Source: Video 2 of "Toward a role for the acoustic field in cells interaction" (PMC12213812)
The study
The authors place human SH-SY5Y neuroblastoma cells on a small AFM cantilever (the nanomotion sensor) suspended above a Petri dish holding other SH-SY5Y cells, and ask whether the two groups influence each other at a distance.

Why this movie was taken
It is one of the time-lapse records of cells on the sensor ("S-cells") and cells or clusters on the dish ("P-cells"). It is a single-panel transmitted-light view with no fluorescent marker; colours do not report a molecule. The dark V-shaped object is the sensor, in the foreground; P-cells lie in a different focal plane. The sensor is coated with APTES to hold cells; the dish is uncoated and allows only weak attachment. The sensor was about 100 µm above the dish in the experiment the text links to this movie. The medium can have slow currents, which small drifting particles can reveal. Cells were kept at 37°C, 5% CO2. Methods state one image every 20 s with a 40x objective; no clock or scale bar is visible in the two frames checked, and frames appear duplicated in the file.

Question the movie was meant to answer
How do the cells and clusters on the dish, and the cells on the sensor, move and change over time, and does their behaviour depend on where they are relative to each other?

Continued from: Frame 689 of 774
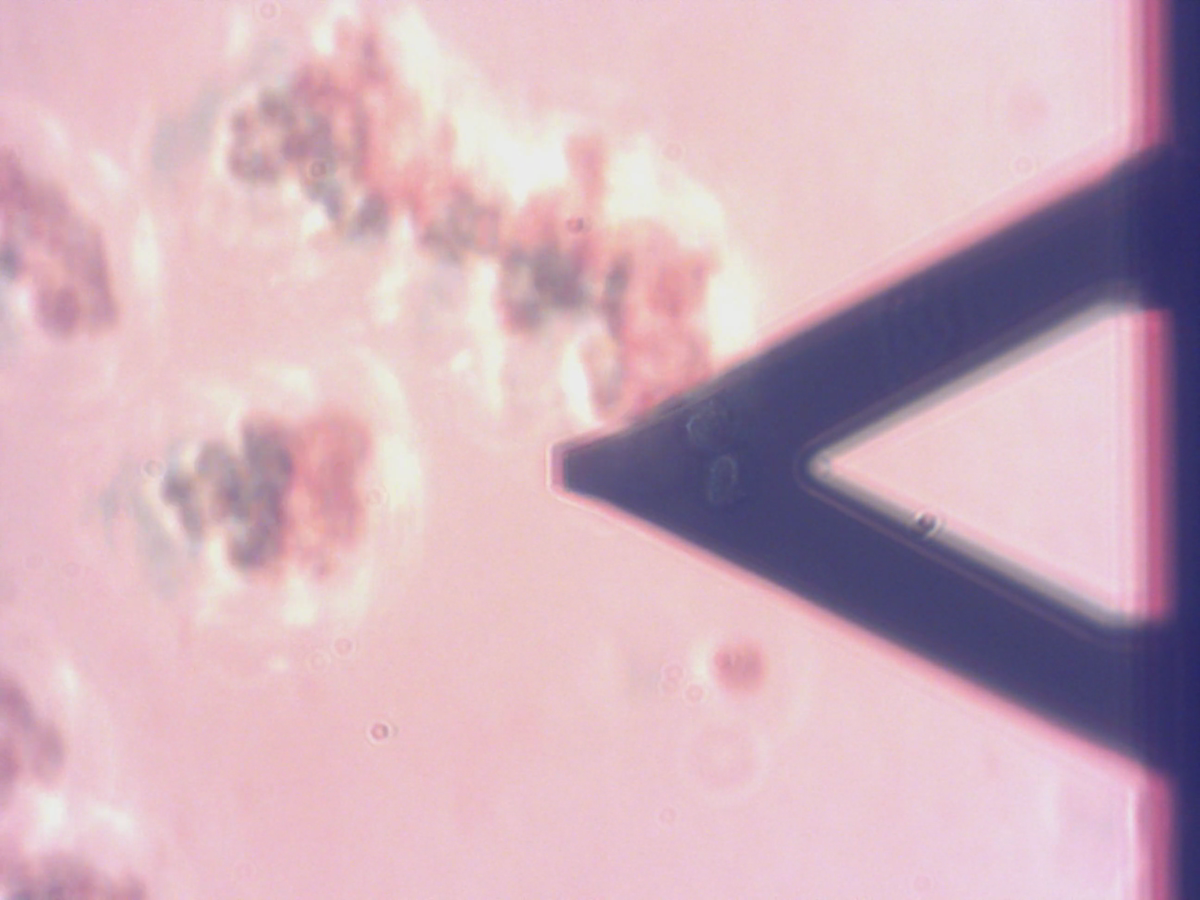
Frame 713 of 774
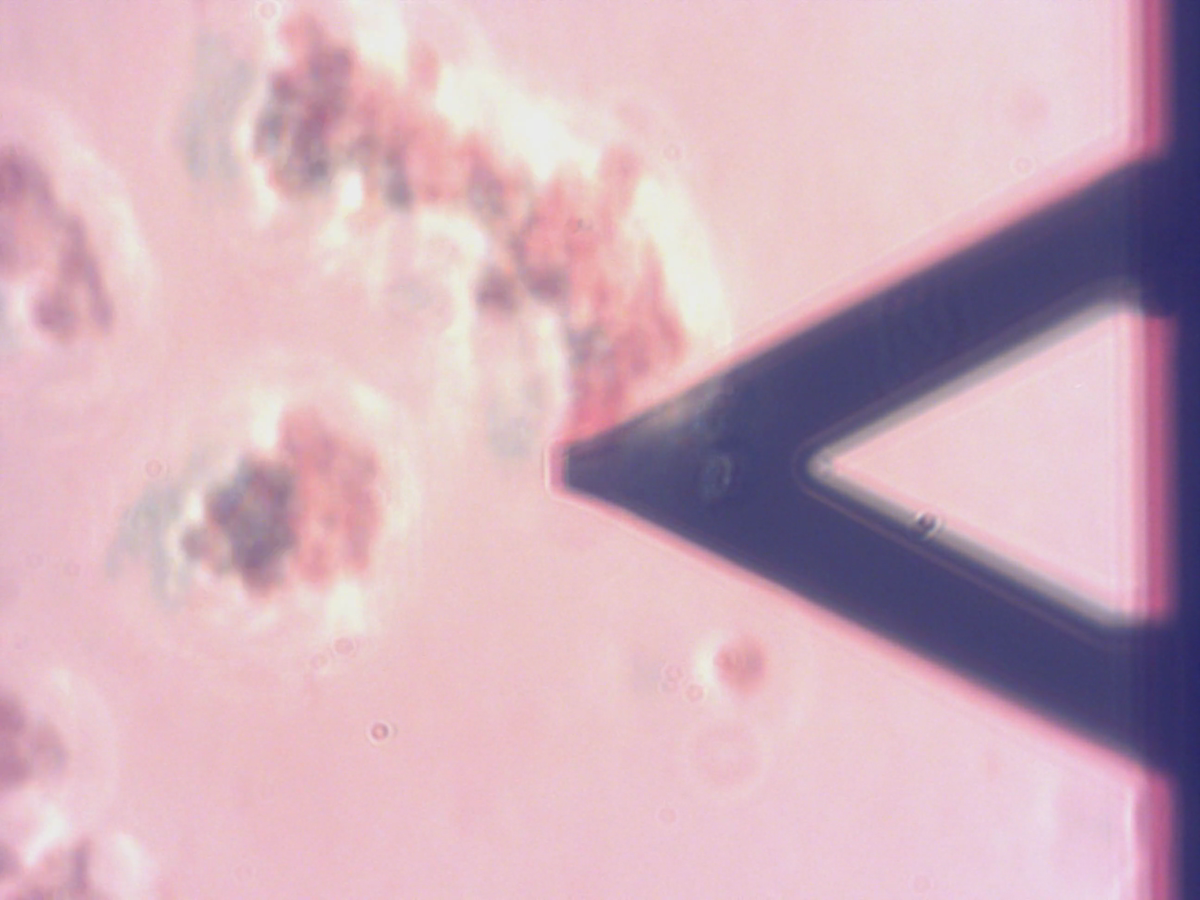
The upper P-cell column swings back the other way, still as one linked tissue. Within about 4 minutes at the stated interval, its lower limb slides tipward along the arm until it meets the sensor tip, while its far end lifts and shifts slightly baseward. It then slows and bows into an arch; late on, the far end drops again. This repeated reversal supports rocking about weak attachments, driven by local flow or uneven actomyosin tension, rather than sustained approach to the sensor.

Ahead of the tip, the P-cell mass reshapes modestly. Its outer cells pack into a tighter knot and the mass tilts, mostly in the last 80 s, consistent with cortical tension rounding up a cohesive cluster, although rolling could look similar. The single P-cell near the sensor barely moves.

The lower S-cell keeps its place, but its partner's outline dissolves as the P-cell limb slides past the arm. Light altered by P-cells beneath probably hides it, though detachment cannot be excluded.

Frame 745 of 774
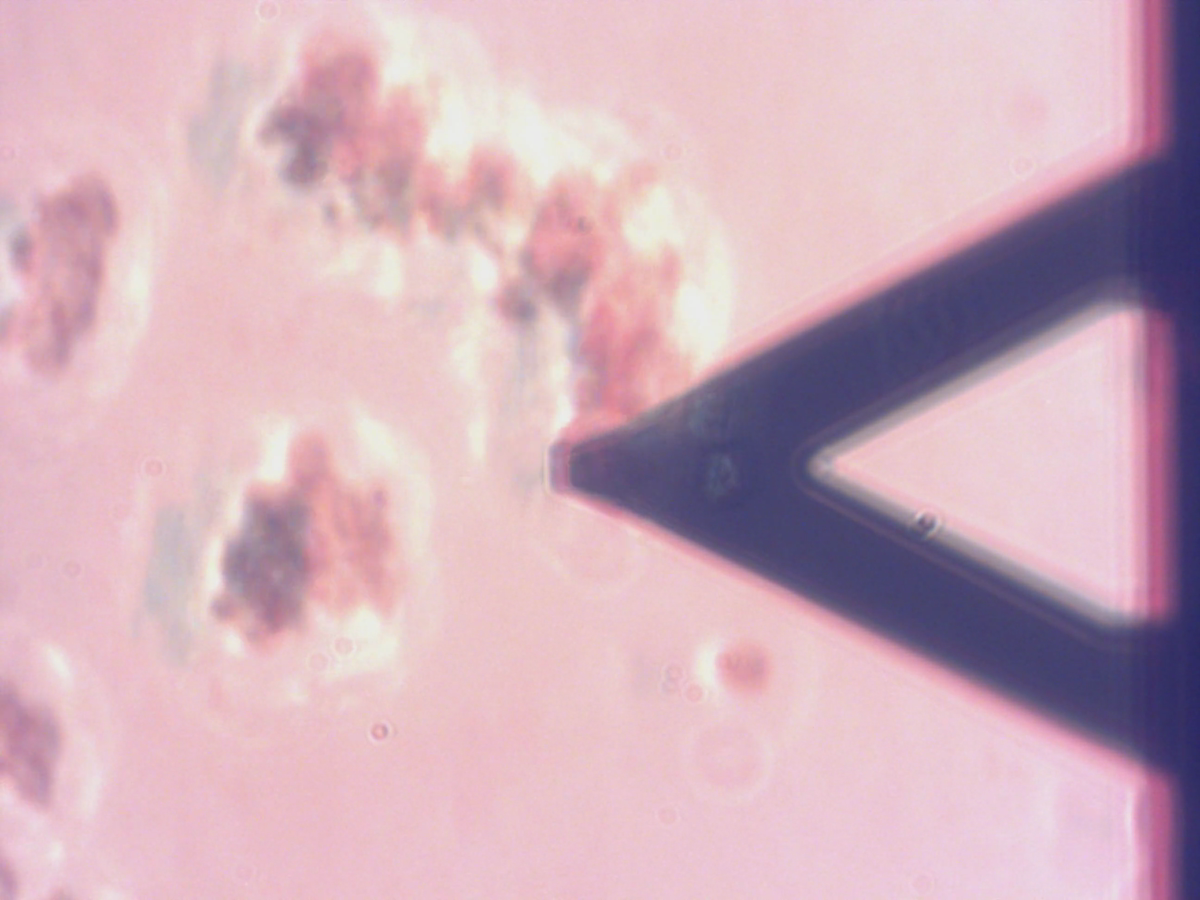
The P-cell group at the far edge turns upright and moves farther into view as one linked tissue, mostly in the first 5 minutes or so at the stated interval. It briefly shows two lobes, then packs into a continuous strip, consistent with cell–cell adhesion holding while it rolls or its cells rearrange.

Ahead of the tip, the P-cell mass creeps roughly one cell diameter away from the upper column, faster in the second half. Its outer edge draws in and a narrow lobe emerges facing the column, so the earlier rounding was temporary. Uneven actomyosin tension could squeeze out this lobe, but rolling could simply expose it. A lower far-edge cluster leaves in the same general direction, fitting local drift, while the anchored single P-cell barely moves.

The upper column mostly pauses: its far end lifts and drops, its limb stays near the sensor tip, and its lobes separate slightly without breaking. The remaining S-cell keeps its place and its partner does not clearly reappear, so prolonged P-cell proximity brings no visible S-cell movement here.

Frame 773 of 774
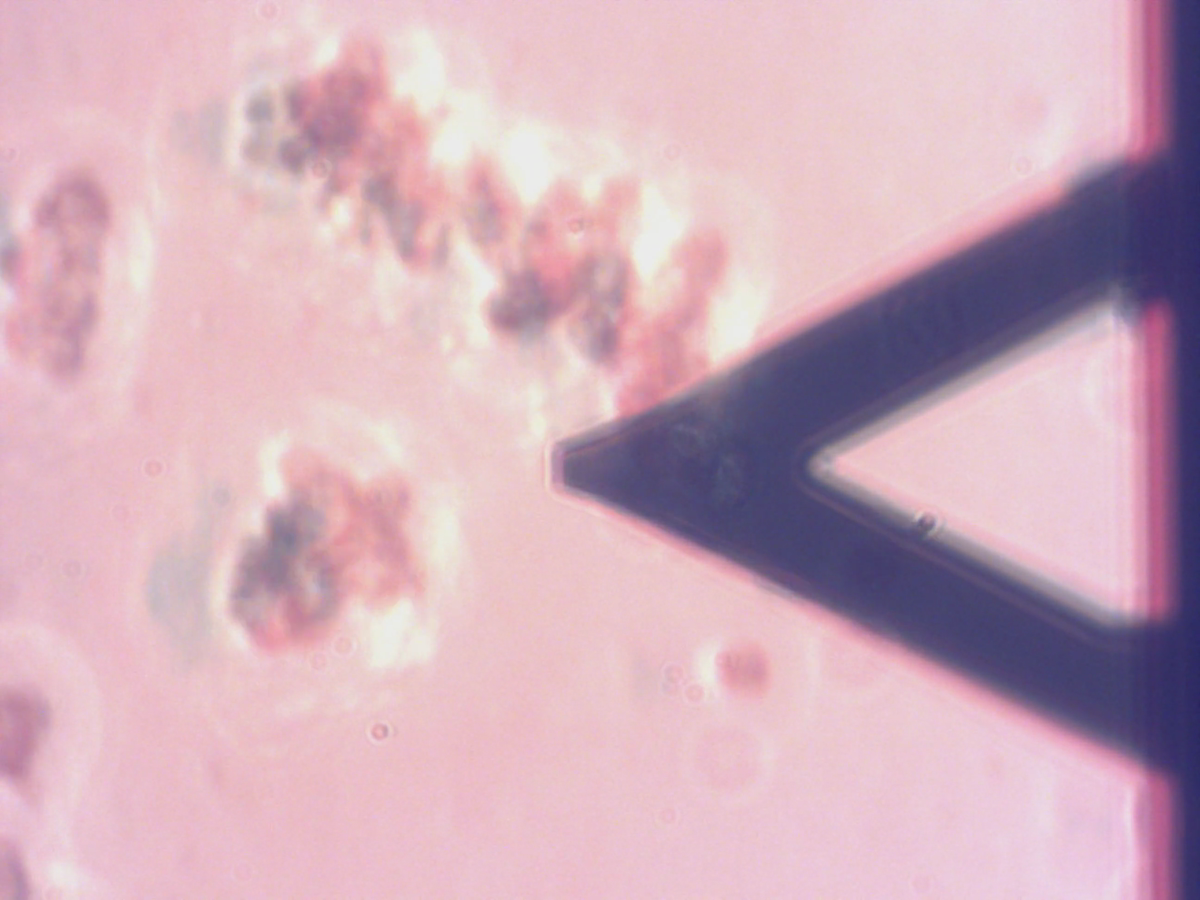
The upper P-cell column reverses once more. Its lower limb first reaches under the sensor tip, then withdraws baseward along the arm, mostly over about 3 minutes at the stated interval. The far end holds its place, so the chain straightens as its lobes loosen without parting, showing that cell–cell contacts outlast the weak grip on plastic.

A lone, rounded cell enters the sensor gap from the base and crosses about five of its diameters in roughly 5 minutes before passing behind the lower arm. Crawling cannot explain that speed, so the cell is probably carried by flow. It travels tipward while the limb moves baseward and the nearby single P-cell stays put, which suggests local currents and unequal anchorage.

Ahead of the tip, the P-cell mass absorbs its narrow lobe, probably under cortical tension, and edges slightly sensorward.

The second S-cell outline is visible again beside the first, so my earlier possibility of detachment now looks unlikely. The movie ends without showing coupling between S- and P-cells.

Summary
SH-SY5Y P-cells on uncoated plastic behave as cohesive tissues on a weak footing: cell–cell contacts hold while substrate attachments slip. Frames 1–197 (about 0–65 min at 20 s per frame; if every picture is stored twice, all times halve) show separate clumps gathering into larger aggregates, often faster than crawling allows. Two sensor-side clumps first travel tipward in parallel, which suggests a local current. Around frames 197–353 (65–118 min), a mass ahead of the sensor tip becomes an arch and captures further cells, while another group collects beside the upper arm. From about frame 433 (144 min), merging gives way mainly to bending, rocking and folding. The arch closes into a compact mass by frame 617 (205 min), and the upper column swings repeatedly until the end (257 min) without breaking.

Flow and actomyosin tension could both supply the force. S-cells leave the inner fork early. From about frame 49 (16 min) to 231 (77 min) one or more spread thin, curved-edged sheets, and the cells gather into a rosette by frame 295 (98 min). One extends protrusions and a mobile thread about two cell diameters long around frames 397–475, and two compact outlines are clear by frame 597. No stable neurite appears, and later fading probably reflects P-cells beneath the sensor.

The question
The movie answers this partly. It clearly shows P-cell aggregates merging and reshaping (frames 1–353), then rocking (433–773), while S-cells make smaller rearrangements and change shape actively. It does not establish dependence on relative position. The upper column stays near the sensor from about frame 353, which is compatible with attraction, but its limb approaches and withdraws repeatedly (567, 597, 713, 773), and the other mass shows no sustained approach. The S-cell protrusions at frames 397–475 point toward the fork or lower arm, not the P-cells, and the S-cell shift toward the column at frame 641 had partly reversed by 653. Debris leaving both arms (117–131) and a fast-drifting cell near the end indicate flow. In the companion Video 1 a P-cell cluster also wanders around the tip and ends overlapping it, but that movie is not a cell-free control. Without an empty sensor, flow tracers and more repeats, signalling cannot be separated from currents or chance.

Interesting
1. P-cell masses hold, then pivot within minutes (frames 525, 567, 597). A few adhesions may bear the load and fail abruptly. Confidence: moderate for the pattern, low for the cause. Test: image paxillin and flow tracers, inhibit myosin with blebbistatin, and compare still with perfused medium.

2. Merged aggregates remain chains or lobes for hours instead of becoming spheres; even the compact mass sends out new lobes. They may be jammed, with too little surface tension or cell rearrangement to round up. Confidence: moderate, since defocus hides their depth. Test: confocal imaging of nuclei and N-cadherin, fusion assays, and N-cadherin blockade.

3. S-cells on APTES repeatedly spread and withdraw thin sheets and threads without settling into a stable spread shape. Charge-based binding, with some adsorbed protein, may support protrusion but not lasting integrin adhesion, and these cycles could themselves contribute to nanomotion signals. Confidence: moderate for spreading, low for the cause, because the dark sensor limits contrast and flow may bend the threads. Test: compare APTES with laminin coatings, label actin and vinculin, and record sensor motion simultaneously.

